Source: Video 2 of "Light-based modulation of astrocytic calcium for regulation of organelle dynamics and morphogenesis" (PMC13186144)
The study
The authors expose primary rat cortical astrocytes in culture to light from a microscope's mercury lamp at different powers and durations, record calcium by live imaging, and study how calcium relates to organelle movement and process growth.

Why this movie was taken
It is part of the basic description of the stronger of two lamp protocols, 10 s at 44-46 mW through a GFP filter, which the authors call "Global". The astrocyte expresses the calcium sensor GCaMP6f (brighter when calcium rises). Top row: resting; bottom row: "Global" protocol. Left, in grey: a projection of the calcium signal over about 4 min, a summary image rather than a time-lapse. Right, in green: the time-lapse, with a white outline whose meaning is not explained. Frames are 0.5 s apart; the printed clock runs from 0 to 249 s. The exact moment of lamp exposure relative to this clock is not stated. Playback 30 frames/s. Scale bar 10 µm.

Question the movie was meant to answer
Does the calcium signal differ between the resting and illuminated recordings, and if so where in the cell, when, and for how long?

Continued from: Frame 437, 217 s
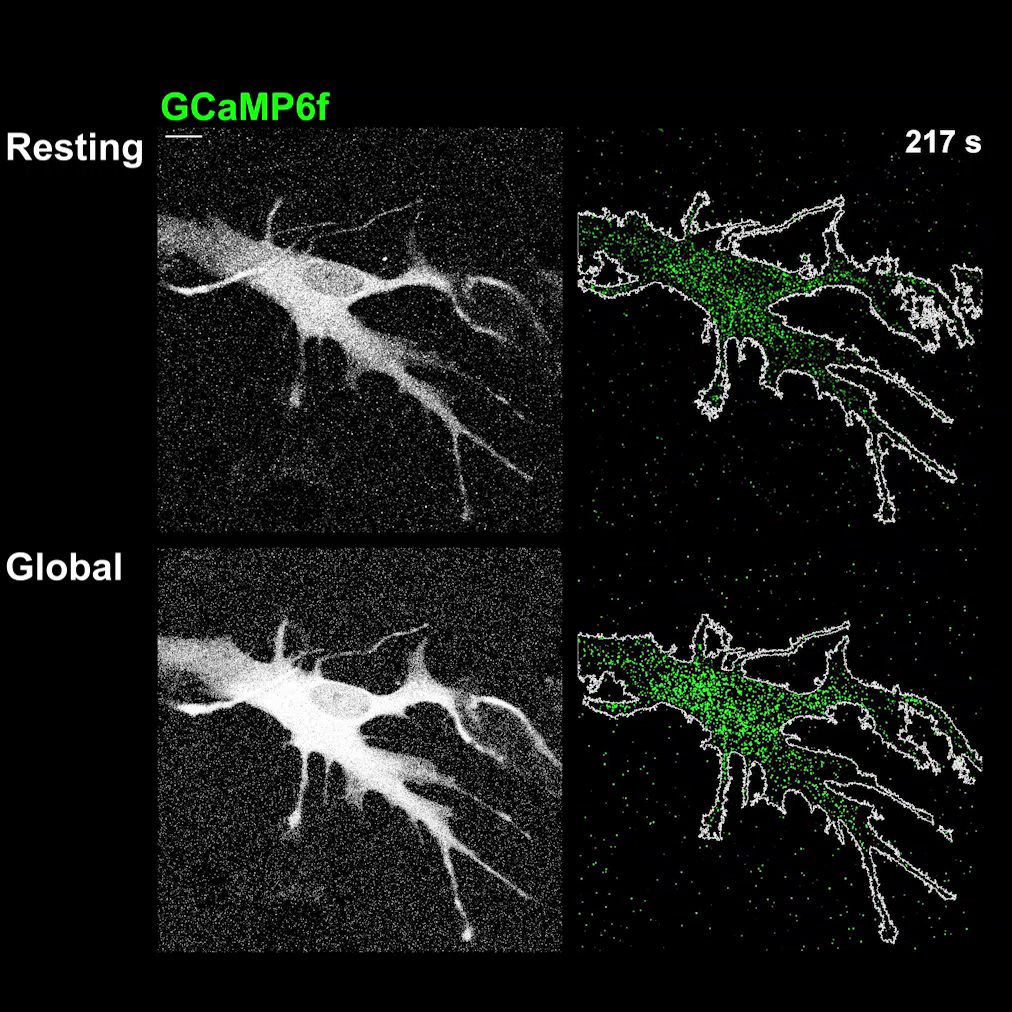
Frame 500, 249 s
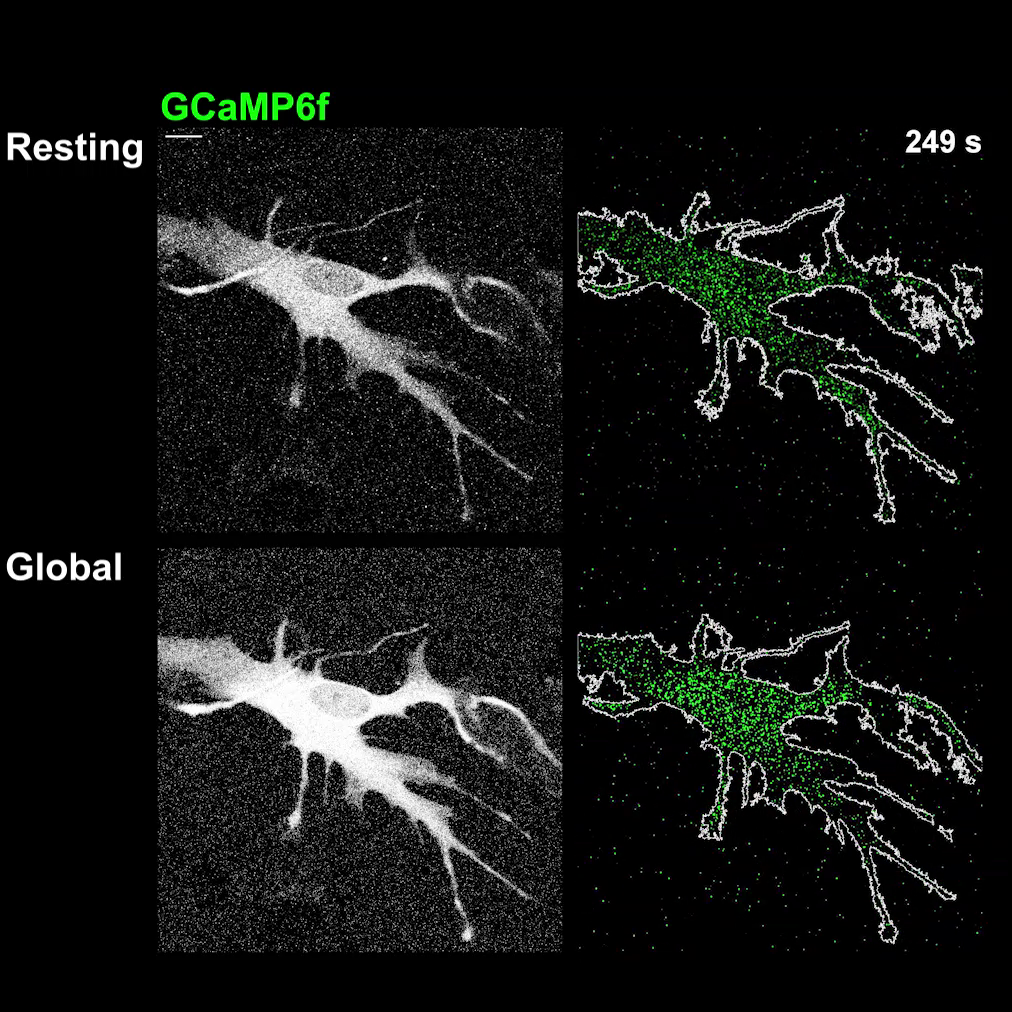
The illuminated astrocyte has brought its soma calcium almost back to the resting level, with one more small release before the recording ends. GCaMP6f in the soma makes a minor rise at about 221 s, then falls and stays within roughly 10% of the resting signal from 228 to 241 s, with only a local rise around the branch point beyond the nucleus near 228 s. The left and central soma rise once more at 244 s, just after the slender process and its thread brighten, and are back near rest by 248 to 249 s. The left soma and the arm beyond the nucleus remain somewhat brighter than at rest, while the lower soma and lower arm do not.

Pumps have therefore probably restored low calcium, and whatever light left behind, such as extra IP3 or sensitised receptors, has largely faded within about 4 minutes. A cell poisoned by light would be less likely to recover. Some bleaching or focus change may contribute, but both recordings share the same background.

At rest, the fork of the long lower arm lights up at about 247 s and the rise moves inward along the arm by 249 s, while the soma stays low. Such local events continue without the lamp; across both recordings, light mainly adds a temporary period of raised, soma-wide activity.

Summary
An astrocyte signals by raising cytosolic calcium, typically through IP3-receptor release from the endoplasmic reticulum or membrane entry, then pumping it away. At rest, this cell kept GCaMP6f low and steady in its soma and produced only local rises: in the slender left process or its thread (11, 73, 116, 196 and 237 s, strongest at 11 s), around the lower-arm fork (41, 63, 207 and 247 s) and briefly elsewhere. In the Global recording, what appears to be the same cell already had about twice the resting signal in its soma at 0 s. It recovered partway by 11 s, while separate branches fired. The soma then rose repeatedly and irregularly, at about 46, 55, 75 to 78, 86, 99, 120, 134, 144, 151, 168, 180, 198 and 207 s. Many rises swept along the arms at roughly 10 to 30 µm/s, inward or outward, fitting regenerative release. Soma rises weakened after about 150 s. By 228 to 241 s the soma was within about 10% of rest, with one small last rise at 244 s.

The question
Yes, the calcium signal differs. The illuminated soma and thick arms are about twice as bright as at rest for most of the first 150 s. The soma rises repeatedly, with arms and distal branches joining in varying combinations; many thin tips stay weak, so "Global" here is not a simultaneous whole-cell rise. The difference shrinks to about 1.3 times rest by 217 s and is nearly gone in the soma from 228 s, apart from the 244 s rise. Its onset is unknown because exposure is not placed on the clock. Equal background in both rows and the late return toward rest argue against display scaling as the cause; bleaching or focus drift may add to the late fall. This is one cell without an unexposed repeat. IP3 receptors are a likely route: in the paper's own IP3-receptor triple-knockout movie, I find no cell-wide rises after the same lamp protocol, while its control cell shows them.

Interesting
1. The slender process and the lower-arm fork fire in both recordings. The slender process reaches similar brightness in both, with three clear rises at rest and more than ten after light. Light may therefore change how often sites fire, and whether the soma joins, more than how strongly each fires. Confidence is moderate. Test: map event sites over long paired recordings, including mock exposure, then block IP3 receptors or remove external calcium.

2. Rises travel both ways along the same lower arm: inward at 3 to 6, 43 to 46, 141 to 144 and 154 to 156 s, outward at 55 to 58 and 120 to 123 s. Waves can also fail: the strong inward sweep from the distal branches at 183 to 185 s stops at the soma. Confidence is moderate, given half-second sampling. Test: faster imaging, with local IP3 uncaging at each end of an arm.

3. The thick lower arm drops out first, reaching its resting signal between events by about 175 s, while the soma keeps rising until about 207 s. Arm stores may refill poorly, or the arm may clear calcium sooner. The resting arm also dims, by about a third over its recording, so focus or bleaching contributes. Confidence is low. Test: add a calcium-insensitive marker and an ER calcium sensor.

